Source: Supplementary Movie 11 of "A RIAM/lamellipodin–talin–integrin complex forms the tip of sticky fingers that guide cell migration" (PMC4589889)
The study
The authors use bimolecular fluorescence complementation (BiFC) in living cells to study a complex of an adaptor protein (RIAM or lamellipodin), talin and integrin, and ask where it forms and what it needs. Half of the fluorescent protein Venus is on RIAM, the other half on the cytoplasmic tail of the integrin alpha subunit; they fluoresce when brought close together, by design through talin. Joined halves can make a complex longer-lived.

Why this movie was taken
It tests the role of ligand binding. U2-OS cells express VN-RIAM, integrin αIIb-VCβ3(D119A), a mutant that cannot bind ligand, and mCherry-LifeAct. They were plated on fibrinogen for 2 h, then filmed by TIRF microscopy, which shows only what lies close to the coverslip; parts that tilt away can fade from view. Two cells are shown, one per row. Columns: LifeAct (red, filamentous actin), BiFC (green), overlay. One frame every 5 s, 20 frames; no clock is printed. Scale bar 5 µm.

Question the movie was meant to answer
Is there BiFC signal when the integrin cannot bind its ligand, and if so, where is it relative to actin and how does it behave over time?

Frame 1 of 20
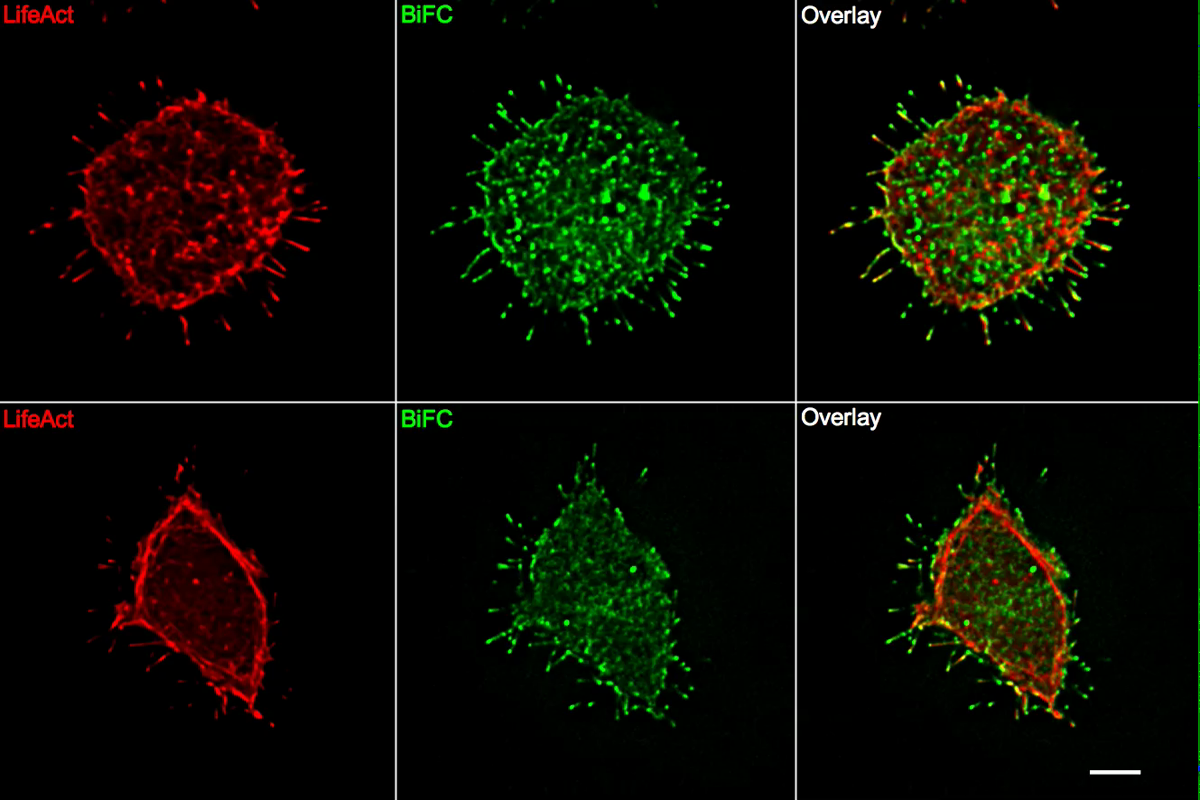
Integrin αIIbβ3 normally grips fibrinogen outside the cell while its tails connect to actin through talin. RIAM, a Rap1 effector, brings talin to the membrane; talin then binds the β3 tail and switches the integrin to its high-affinity state. RIAM also binds Ena/VASP proteins, which favour filament elongation, so the complex could sit where actin grows. Here the D119A mutation disables the ligand-binding site, so the experiment asks whether RIAM, talin and integrin can assemble from the inside without engagement.

Both cells already carry BiFC signal, so the mutant αIIbβ3 has come close to RIAM without binding fibrinogen, although joined Venus halves may preserve earlier encounters. Each cell extends thin, filopodia-like actin fingers, and BiFC concentrates in many of their tips, often as a small knob, with weaker signal along some shafts. Fingers that look detached probably have bases lifted out of the TIRF field. Under the cell bodies, BiFC puncta mostly do not coincide with actin; they could be membrane clusters or vesicles. The upper cell is round with a mottled cortex; the lower is angular, edged by actin bundles. Neither shows large, elongated BiFC plaques like mature focal adhesions. Attachment probably relies on endogenous integrins. One frame cannot show whether the tips move.

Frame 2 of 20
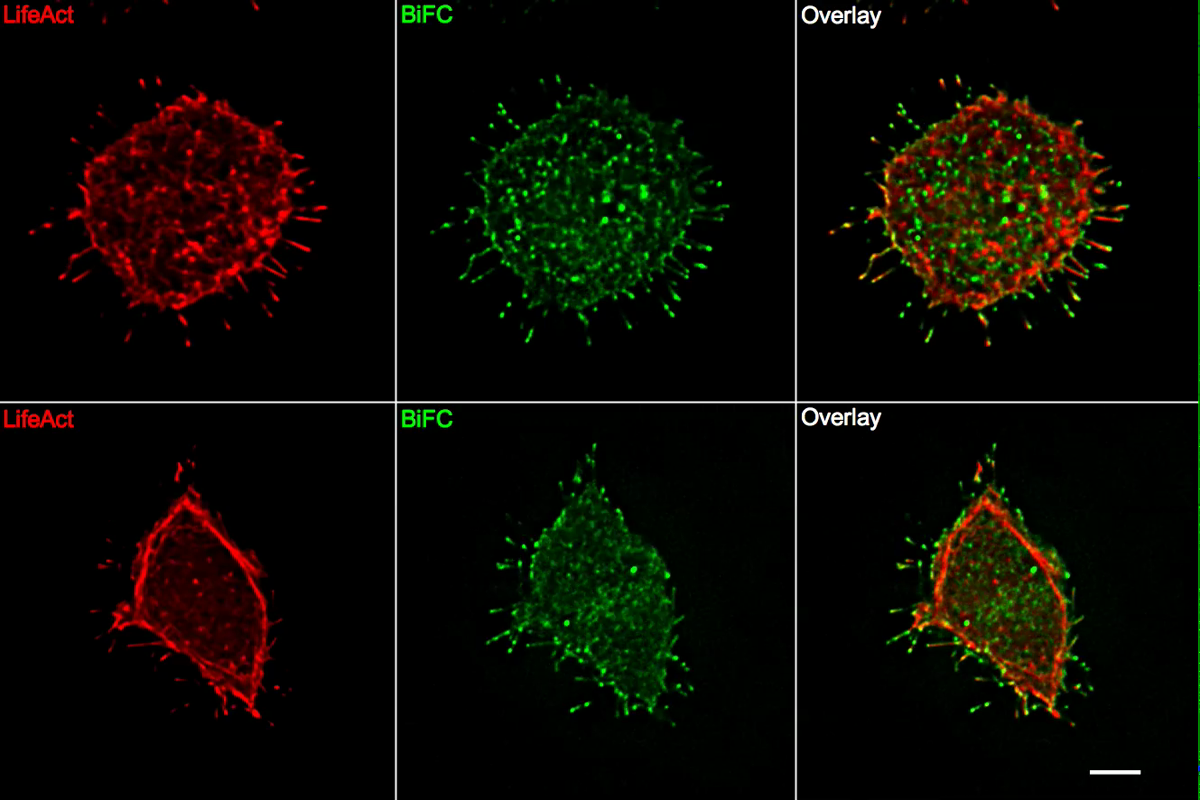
Over these 5 s the RIAM-integrin signal stays at the ends of the actin fingers. In both cells most BiFC tip knobs persist at nearly the same positions, with only small shifts, so the mutant integrin's association with tips is more than a momentary encounter. Reach may be nearly balanced by retraction, or the fingers may be paused; one interval cannot separate these. The larger BiFC puncta beneath the upper cell also hold their places, still mostly apart from actin, which argues against rapidly travelling vesicles for those spots.

One separate BiFC finger beside the pointed upper end of the lower cell disappears. It probably swung or lifted out of the TIRF field, though retraction is possible; without ligand binding, this integrin cannot anchor it to fibrinogen. BiFC in the upper cell falls by about a third, in fingers and body alike, while LifeAct does not fall, so the complex has not selectively left either place. Venus bleaching or a change in illumination would explain this better than dissociation, but the lower cell loses only about 7%, so the loss is not a property of the complex common to both cells.

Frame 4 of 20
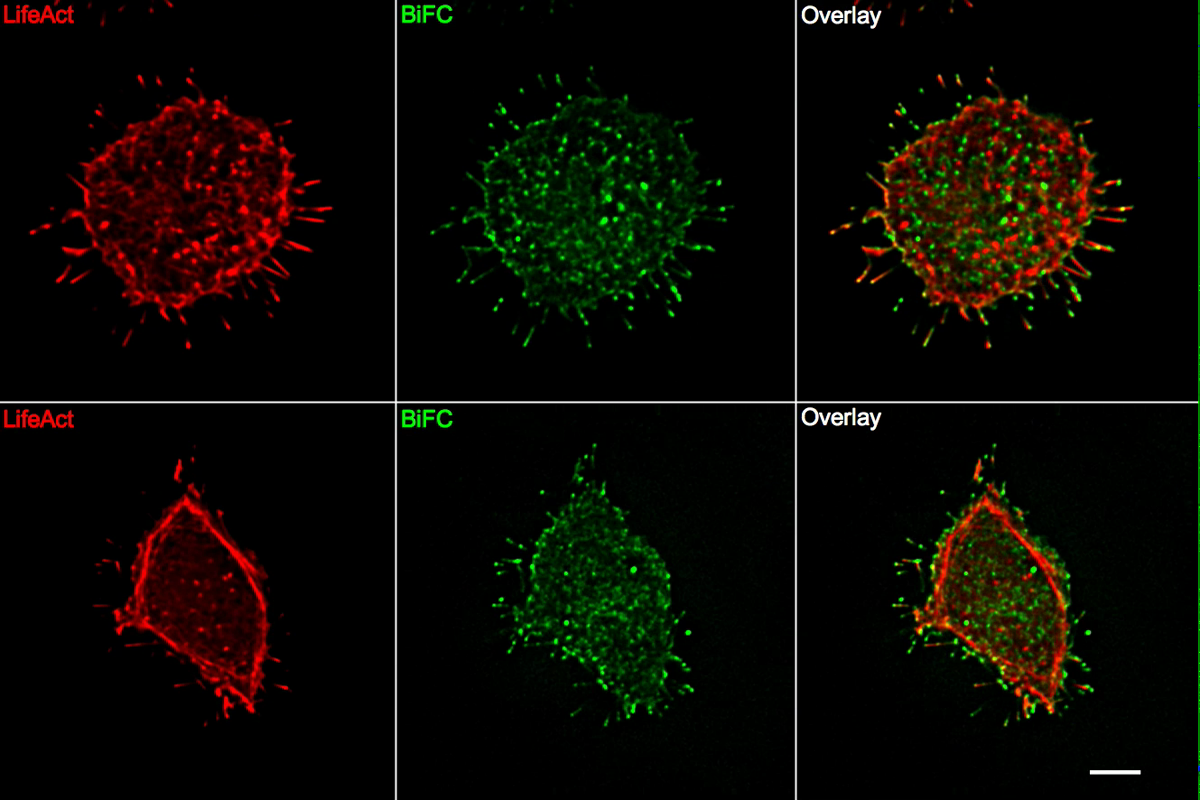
The fingers keep moving individually while the RIAM-integrin complex stays at most of their tips. On the upper cell's right flank, one of a close pair of fingers advances by about 0.4 µm in 10 s and its weak BiFC end moves out with it, so the complex can travel with a growing tip. The finger above behaves differently: its LifeAct extends about 0.6 µm until it reaches a bright BiFC spot that has not moved, so that spot may be fixed to the coverslip or may mark a tip whose shaft was previously out of the TIRF field.

Beside the pointed upper end of the lower cell, a BiFC tip shows briefly on the flank opposite the one where a finger was lost earlier, so it is a different finger. An isolated BiFC spot also appears beyond the cell's right-hand edge, probably another tip dipping toward the coverslip.

In the upper cell, a thin actin finger becomes clearer on the left flank, while a finger just below it swells into a wedge of actin with little BiFC, through local assembly or settling of its base. BiFC beneath this cell continues to dim, by about a tenth, without recovering; the lower cell now dims at a similar rate, as expected from Venus bleaching. No large adhesion plaques form.

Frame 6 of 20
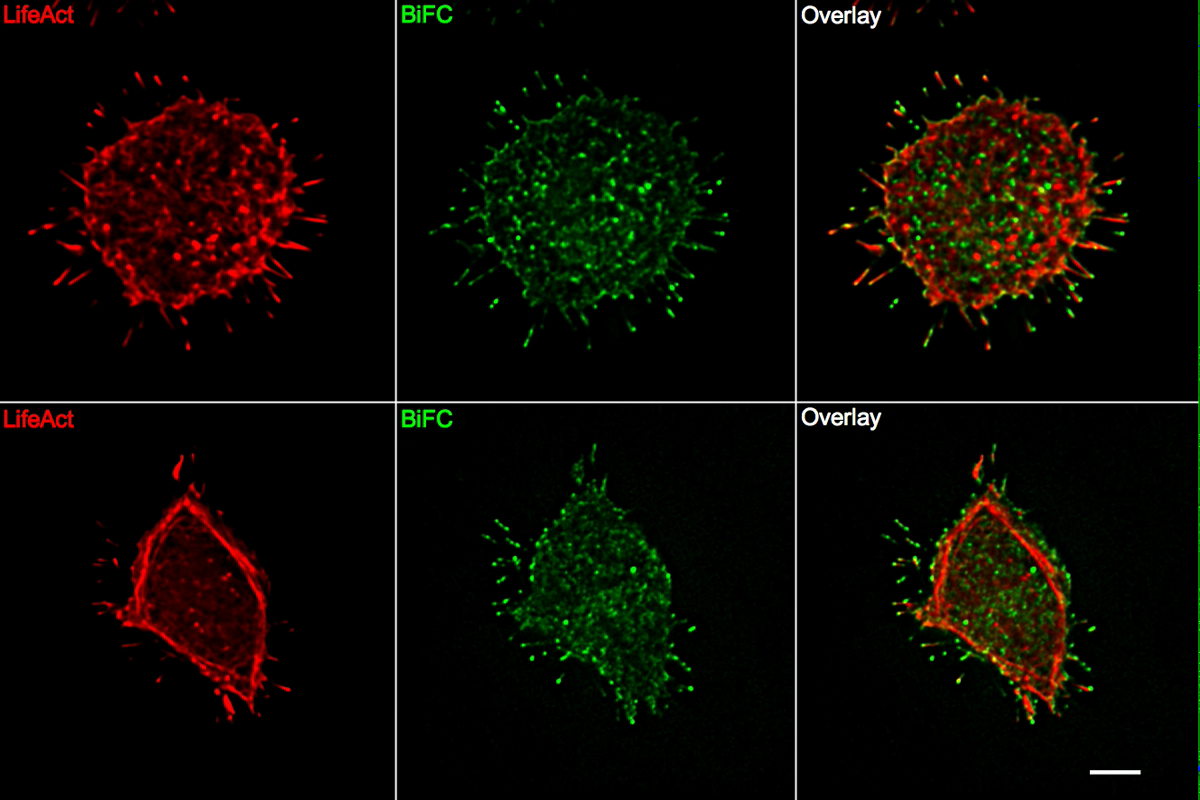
Neighbouring fingers can fold together while their ends retain the RIAM-integrin signal. On the upper cell's right flank, the outermost of a close pair dips toward the finger beside it: its BiFC knob comes to lie next to the neighbour's tip and its own distal LifeAct leaves view. The outline seems to shorten, but the finger that remains advances slowly, by about 0.3 µm in 10 s, so this is probably bending, and perhaps bundling, rather than retraction. Above this pair, LifeAct now reaches past the unmoving BiFC spot, which is left beside the shaft; at least one bright spot therefore does not ride on a growing tip.

An actin finger on the opposite flank shows more of its length. On the lower cell's left flank, BiFC-tipped fingers become more distinct beyond the actin-bundled edge, through growth or by settling toward the coverslip. At its pointed upper end, the actin patch gains about a quarter more LifeAct while BiFC there barely changes, probably local filament assembly.

Beneath the upper cell, the group of large BiFC puncta loses its earlier arrangement as some dim and others stand out. This weakens the earlier view that these spots hold their places: they may be mobile vesicles or membrane clusters, or may be shifting in height. Most still lie apart from actin, and no large adhesion plaques appear.

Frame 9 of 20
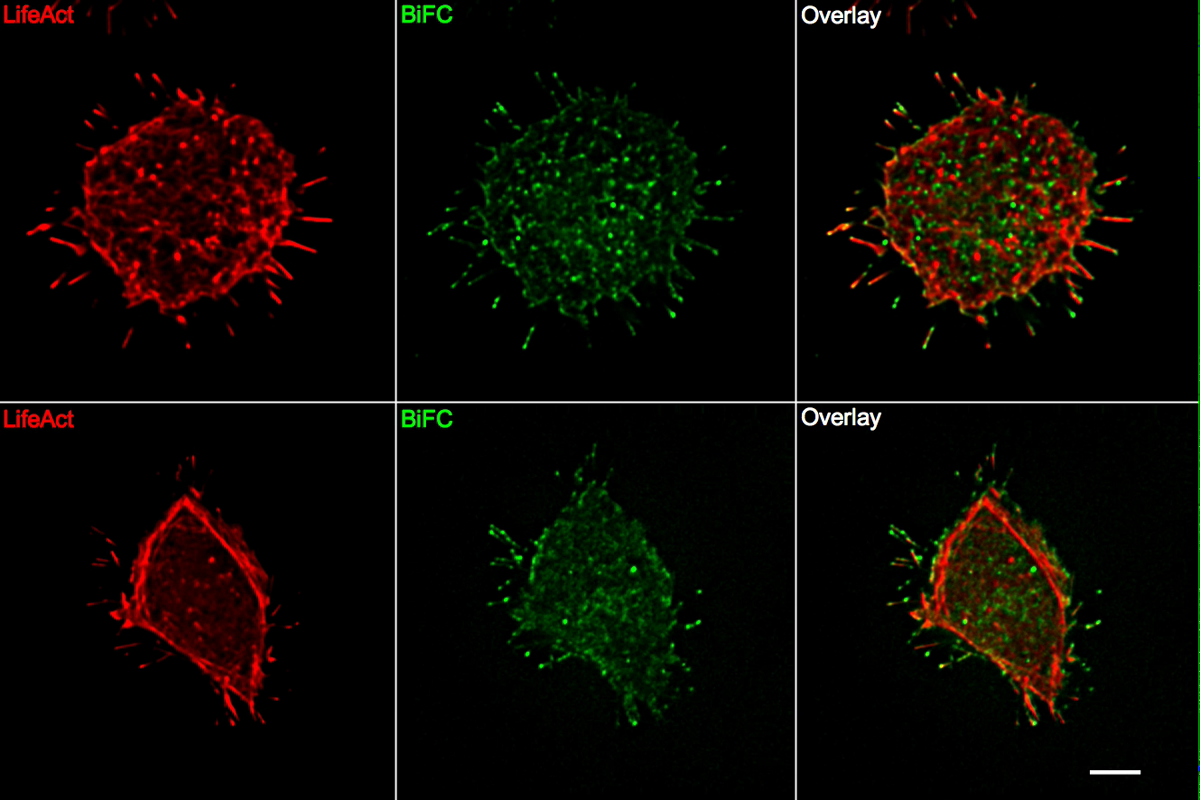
The actin fingers turn over within seconds while the RIAM-integrin complex stays at most tips, so keeping it there does not seem to need a stable, ligand-gripping finger. At the pointed upper end of the lower cell, the thick actin patch holds for 5 s and then loses about three-quarters of its LifeAct in the next 5 s, leaving thin filaments. BiFC there falls only by about a fifth over that step, so filament disassembly fits better than lifting, which should dim both.

In the upper cell, the folded pair on the right flank now reads as one finger. It lengthens steadily by about 0.5 µm, and its LifeAct strengthens, perhaps partly because two bundles overlap. Its BiFC spot stays close to the advancing end but dims, so actin and complex need not rise together. A faint BiFC tip just beyond it is probably the neighbour's end at the limit of the TIRF field. A thin finger on the left flank fades from view. BiFC forms beads along several shafts, perhaps complexes moving along them or small membrane clusters. On the lower cell's left flank, two separate BiFC fingers swing together until they lie side by side.

BiFC beneath the lower cell turns hazier, perhaps from a slight focus change, but one bright punctum holds its place, so not all such spots are mobile. No large adhesion plaques appear.

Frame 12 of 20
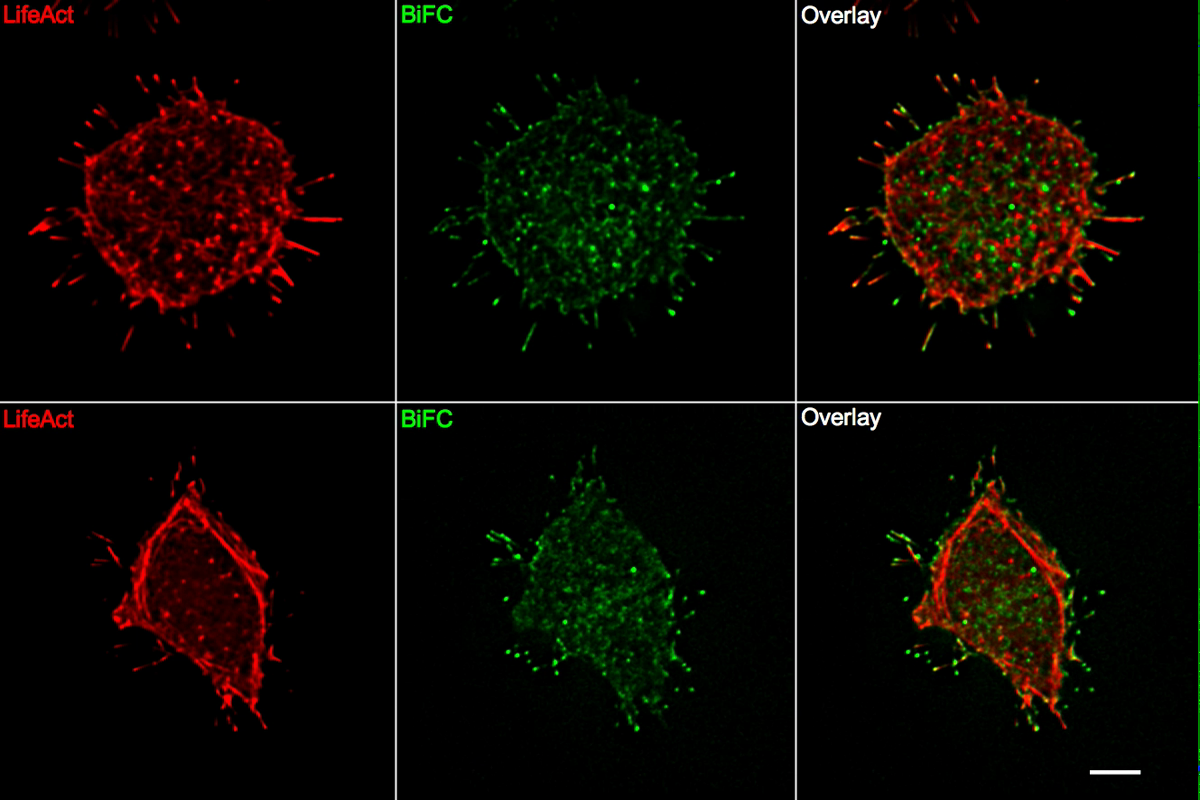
The RIAM-integrin complex moves outward with a growing protrusion on the upper cell's lower right flank, where a finger and its BiFC tip advance together by about 0.7 µm in 15 s. That speed, near 0.05 µm/s, is plausible for filament elongation at the tip.

A larger change on the right flank is less simple. The slowly lengthening finger there appears to gain about 1 µm in 5 s and then stops, but a faint BiFC tip already lay close to the new end. That tip brightens, carries a short separate piece of actin and falls into line with the finger. The burst is therefore probably the neighbour's distal segment settling back toward the coverslip and joining, rather than rapid growth. In the finger above, a new BiFC spot likewise appears ahead of the visible actin, and LifeAct reaches it in the last 5 s, a gain of about 0.8 µm; the older bright spot stays fixed beside the shaft.

A left-flank finger stands out within 5 s, but its root lies about 2 µm from that of the finger that faded, so it is a neighbour. Lower on that flank, a finger loses its shaft from the base outward while its BiFC tip stays put, so the complex at the tip outlasts the visible shaft. Several BiFC spots beside the lower cell also have little LifeAct signal, perhaps tips with few filaments.

The lower cell's BiFC sharpens and then blurs again, supporting a focus change for the earlier haze. No large adhesion plaques form.

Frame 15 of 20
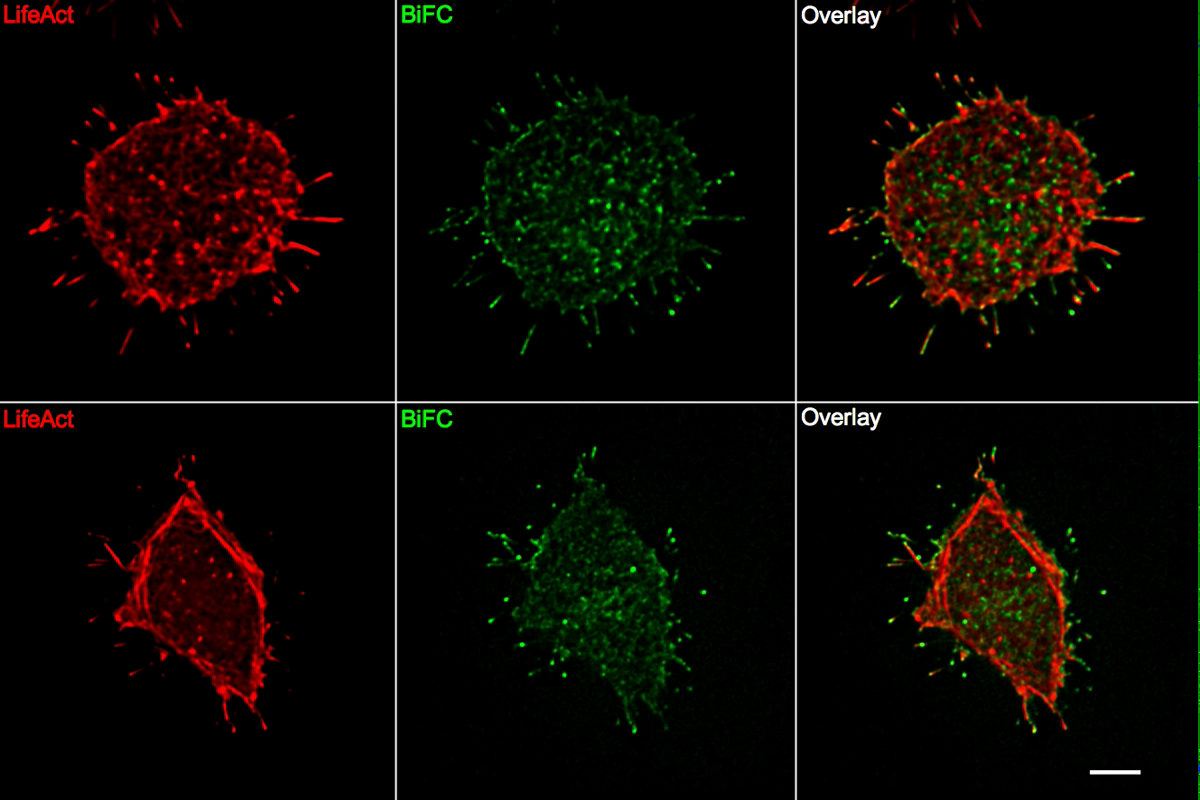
The actin fingers keep reshaping while the RIAM-integrin complex remains at many tips. In the upper cell, the long right-flank finger holds its length and keeps only dim BiFC near its end, probably with filament assembly balancing retrograde flow. A finger on the lower right flank extends by about another 0.6 µm with its BiFC tip moving along, then in the last 5 s its base breaks into dimmer LifeAct segments, through local disassembly or lifting; the BiFC tip does not fall back. On the left flank, the thin finger that had stood out vanishes within 5 s, and the lower finger that was losing its shaft is reduced to little more than a BiFC spot, still near its old tip position. The complex can thus stay in place after most of the visible actin has gone.

At the pointed upper end of the lower cell, separate actin fragments join into a thin, bent finger reaching the cell, with BiFC at its far end. This supports the idea that apparently detached fingers can have shafts outside the TIRF field, although new assembly is also possible; the bend suggests a flexible bundle of few filaments. A left-flank finger also shows a longer continuous shaft.

The brightest BiFC puncta beneath the upper cell fade, while one under the lower cell persists, so these clusters differ in stability or depth. No large adhesion plaques form.

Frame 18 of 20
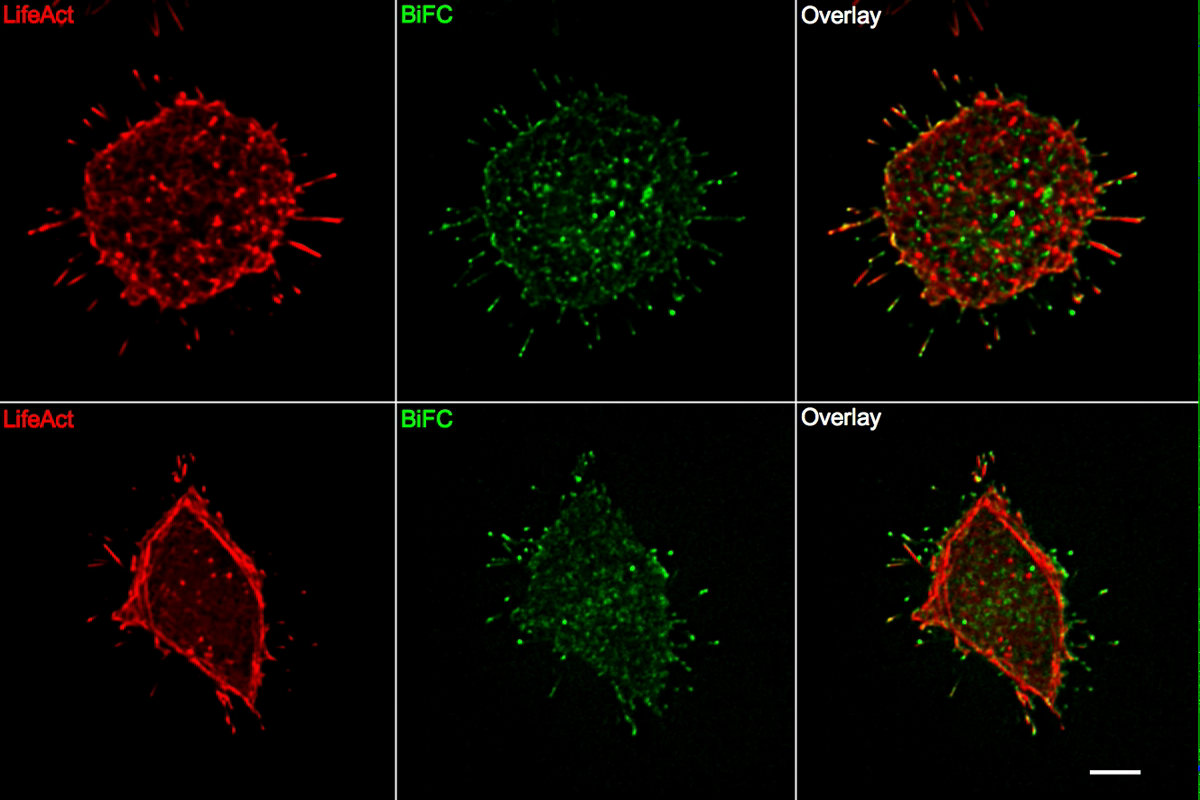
The RIAM-integrin complex remains at finger ends even when the shafts behind them lose their visible link to the cell. At the pointed upper end of the lower cell, the bent finger is disconnected within 10 s and becomes several short actin pieces with BiFC at their far ends. LifeAct in this group nevertheless rises by about half, so only the base was lost from view while more filaments assembled or settled near the coverslip beyond it. Fingers at the opposite end also become segmented, through local severing or lifting. One of the upper cell's lower-left fingers loses about 60% of its LifeAct but only about 30% of its beaded BiFC, another sign that complex and filament levels can diverge.

Fingers at the lower cell's lower-left edge show the other outcome: one finger and a nearby BiFC knob vanish within 5 s in both signals, as expected from lifting or retraction. A different BiFC-bearing actin finger then appears along that edge in the last 5 s, through growth or settling. Off the lower cell's right flank, a BiFC tip comes into view within 5 s and is still there 10 s later.

Beneath the upper cell, BiFC puncta brighten again and a new cluster stands out, so their earlier fading was probably not simply disassembly; movement in depth or focus fits better. No large adhesion plaques form.

